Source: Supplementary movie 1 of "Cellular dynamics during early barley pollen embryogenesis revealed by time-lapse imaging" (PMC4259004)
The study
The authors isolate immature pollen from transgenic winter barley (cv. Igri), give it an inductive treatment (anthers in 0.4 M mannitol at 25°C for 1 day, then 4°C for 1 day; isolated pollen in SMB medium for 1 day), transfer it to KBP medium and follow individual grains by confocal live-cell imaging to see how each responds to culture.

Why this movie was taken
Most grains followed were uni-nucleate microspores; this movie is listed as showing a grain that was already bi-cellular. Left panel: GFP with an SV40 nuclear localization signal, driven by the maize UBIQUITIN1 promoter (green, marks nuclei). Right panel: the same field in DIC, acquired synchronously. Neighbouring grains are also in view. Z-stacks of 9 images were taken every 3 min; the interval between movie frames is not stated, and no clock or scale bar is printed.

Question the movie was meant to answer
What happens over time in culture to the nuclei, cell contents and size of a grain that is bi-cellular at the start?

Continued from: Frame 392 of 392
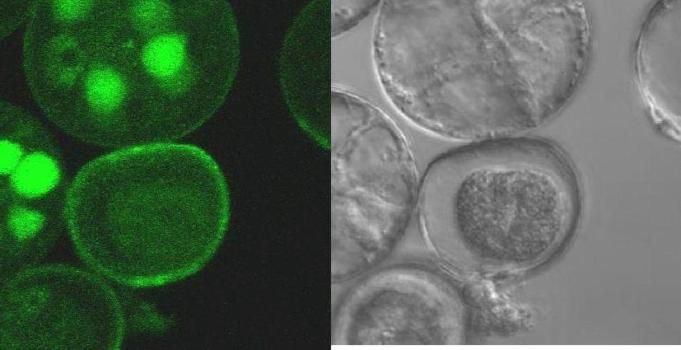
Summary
Water uptake into a dominant vacuole probably drives the grain's expansion against an elastic wall, while streaming cytoplasm moves its nuclei. Times are frame numbers, because the frame interval is not stated.

The central grain starts with a large, probably vegetative nucleus and a dimmer, presumed generative one. They travel down the flank to the pore (frames 1–124), overlap at frame 93, re-separate (124, 174) and part fully by 243, arguing against fusion. Size is nearly constant to frame 93, then swelling is steady: about 5% wider than at the start by 124, 10% by 173 and about 31% by 332. The vegetative nucleus enlarges; the smaller one's NLS-GFP fades over several frames (287–332). At 336 the grain bursts beside its pore, and its dead contents then condense (to 392).

The lower neighbour also swells, by about 17%, before it collapses (by 243). The upper neighbour divides with a new partition (by 287), the left neighbour probably divides too (by 392), and both contain several nuclei at the end.

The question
Partly answered. The nuclei stayed separate and moved about: the larger one grew and dimmed, and the smaller one faded without visible daughters (frames 1, 174, 243, 332). The cytoplasm stayed thin and mobile around a persistent vacuole, with no visible starch filling. The grain widened by nearly a third, roughly doubling its volume, then burst and shrank below its starting size (frames 332, 336, 392). Size, contents and death are clear.

Whether the grain was truly bi-cellular is inferred from two nuclei and a rounded body around the smaller; no generative-cell wall was resolved. The smaller nucleus's fate is also unresolved. One grain cannot show what bi-cellular pollen usually does. Swelling and bursting are not special to it: a non-embryogenic (type II) grain in another movie of the study, showing a single nucleus at the start, also kept a large vacuole, swelled and burst.

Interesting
The smaller nucleus loses NLS-GFP while its rounded granular body persists (287–332). Neighbouring nuclei entering probable mitosis lose theirs in one frame step, become a broad cloud and re-form daughters about eight frames later (287, 392); this one fades over six to eight frames with no cloud and no daughters. I therefore favour movement out of the imaged depth or degeneration over mitosis, without certainty. A histone reporter plus a plasma-membrane marker, imaged through the whole grain, would separate these.

The vegetative nucleus widens by roughly a quarter between frames 19 and 332, while dimming. It could be replicating DNA, loosening chromatin or scaling with the swelling cell. Enlargement is likely, since early saturation would exaggerate the starting size, though late blur could inflate the end size; the cause is a guess. EdU labelling and DNA quantification would test it.

The burst wall recoils to about 13% below the grain's starting diameter (frame 392). The wall was therefore probably already stretched at the start, with growth largely elastic; I am moderately sure, as later shrinkage of dead material could contribute. Stepwise changes in medium osmolarity, measuring grain diameter and bursting, would test this and whether osmotic support rescues such grains.

